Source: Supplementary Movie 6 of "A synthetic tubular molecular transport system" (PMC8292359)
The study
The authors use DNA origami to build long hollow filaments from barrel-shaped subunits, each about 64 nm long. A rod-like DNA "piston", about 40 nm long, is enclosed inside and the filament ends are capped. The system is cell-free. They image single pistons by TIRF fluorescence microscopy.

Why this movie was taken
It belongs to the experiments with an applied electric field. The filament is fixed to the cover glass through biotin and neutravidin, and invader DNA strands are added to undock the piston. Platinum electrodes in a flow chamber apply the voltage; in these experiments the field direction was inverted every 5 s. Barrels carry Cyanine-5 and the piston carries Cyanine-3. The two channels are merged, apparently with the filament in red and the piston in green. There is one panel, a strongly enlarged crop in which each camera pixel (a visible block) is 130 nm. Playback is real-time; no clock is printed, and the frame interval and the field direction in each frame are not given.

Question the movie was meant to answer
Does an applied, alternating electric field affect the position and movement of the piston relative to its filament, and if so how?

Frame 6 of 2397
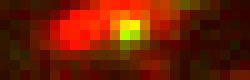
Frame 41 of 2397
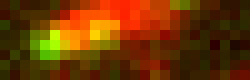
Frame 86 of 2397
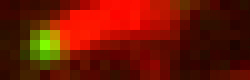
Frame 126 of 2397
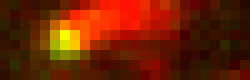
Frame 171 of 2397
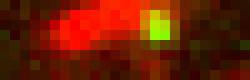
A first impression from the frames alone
The driven period fits exactly ten field cycles, so the last departure may be a release at switch-off rather than a driven run. Noted departures of the piston from the opposite cap (about 191, 359, 523, 691, 861, then five more up to 1527 and 1701) fit a period near 168 frames. One period before 191 is about frame 23. That is when the piston, until then lingering inside the bore, starts its irregular move toward the first end, which it reaches near 41. From about 23 to 1701 is ten whole cycles. Before 23, this clock would have pushed the piston to the opposite cap, yet it sat mid-bore. This suggests that the movie contains both switch-on (about 23) and switch-off (about 1700). If so, the 1701 departure, which stalls at about 0.77 µm and then turns into hopping, was a confined piston set free to diffuse. The movie would then hold its own field-free periods before and after the drive. A trapped piston before 23 and an electrode failure near 1700 remain possible.

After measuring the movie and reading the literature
Movie includes field-off periods; paper plots them
The trapped DNA piston was driven for exactly ten 10-second voltage cycles and then set free when the voltage went to zero, and the paper's own figure of this same piston already draws the voltage switching on and off at those moments.

The movie follows one DNA piston in a capped tube under a field that reverses every 5 s. The first reader argued from timing that the drive lasts exactly ten cycles, with field-free stretches before and after. That is correct, and the paper already shows it. No measured voltage or current is available; the claim rests on the trace and the drawn waveform.

I tracked the piston along the tube in native pixels, every fourth frame. Before frame 23 it sits at 1053-1312 nm, away from both caps, then reaches the first cap by about 45. Nine of nine driven departures from the far cap fit a period of 166.67 +/- 0.23 frames with onset 24.3 +/- 1.3, so ten cycles end at 1691. The last departure comes at about 1699, late by about 8 frames where driven ones scatter by up to 2.7. That corrects the reader's 168 slightly and suits a freed piston that waits before it diffuses. Afterwards it hops between about 300 and 610 nm and never regains the far cap.

The 10 s rhythm carries 0.70 of the variance during drive and 0.01 after. In Movie 7, the one other field movie, piston 2 gives 0.75 and 0.01; two field-free movies give 0.00. Before onset, three of three pistons are not at the far cap, where a running clock would have put them. One test went against this: a circular-shift clock test was not significant in Movie 6 (p = 0.18), because inward runs lag by 8-70 frames; it was in Movie 7 (p = 0.002).

The paper settles it. Fig. 4d is this piston's trace, recognisable by its short second far-cap visit, its stall at 85-88 s and its spike at about 132 s. The voltage drawn is 0 before 0 s, ten cycles, and 0 V from 100 s. The text reports 'diffusion-with-traps type behavior' with the field off. Supplementary Figs 37 and 38 use the same waveform; Fig. 39 shows only wiring. Initial trapping and electrode failure are very unlikely.

One residue: the first step after switch-off (716 nm in 0.24 s) resembles a driven run and exceeds all later field-free steps (322 nm at most); free diffusion gives p = 0.06 to 0.001. But it is one event, it starts about 0.5 s late, and Movie 7 does not support a reverse pull. I do not claim it.

Verdict: real, correctly read, and published in the source paper.

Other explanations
(a) Trapped piston before onset (under 3%): 3 of 3 pistons lie away from the far cap until about 23, and Fig. 4d draws 0 V. (b) Electrode failure near 1700 (about 1%): Fig. 4d and Supplementary Fig. 38 draw 0 V at 100 s. (c) Piston jammed under a continuing field (under 1%): rhythm ends in 2 of 2 pistons. (d) Free release plus a brief reverse pull by residual field or flow (about 4%, compatible with the main explanation). For: first step 716 nm in 0.24 s, within the range of the driven runs' largest steps (474-1210 nm, 9 of 9) and above every later field-free step (322 nm at most); free diffusion p = 0.064 at D = 0.3 um2/s, 0.0013 at 0.1. Against: it began about 0.5 s after the predicted switch-off, whereas driven runs leave at the switch; Movie 7 piston 2 moved left at 1705 and was back at 1709, like its ordinary hops (it also showed a partial excursion at 1693); Fig. 5e shows fast non-Gaussian tails in undriven motion; the stop at 740-770 nm is a known pause site of driven runs; one event chosen afterwards.

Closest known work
PMC8292359 (source, opened): identical; Fig. 4d plots this trace with the voltage, leaving nothing new in the main claim. PMC9300469 (opened): DNA origami rotary motor with field off-on-off traces; rotary, AC-driven, one variant unwinds a spring when the field is off. PMC8429550 (opened): short comment on the source; nothing on switch-off in the passages returned. PMC4980458 (abstract only): DNA origami rotaxanes sliding on axles. PMC11066961 (abstract only): electrically switched DNA rotor.

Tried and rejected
Frame 1 as a real start: rejected, copy of the last frame. First automatic period fit: replaced, one mis-detected event. Circular-shift clock test in Movie 6: p = 0.18, not significant because inward runs are delayed; the spectral test, with field-off and field-free movies as negatives, is clear. Backward jerk at switch-off: not supported in Movie 7. Search for electrode switch-off transients: nothing relevant; robotic-arm search returned only unrelated soft robots.

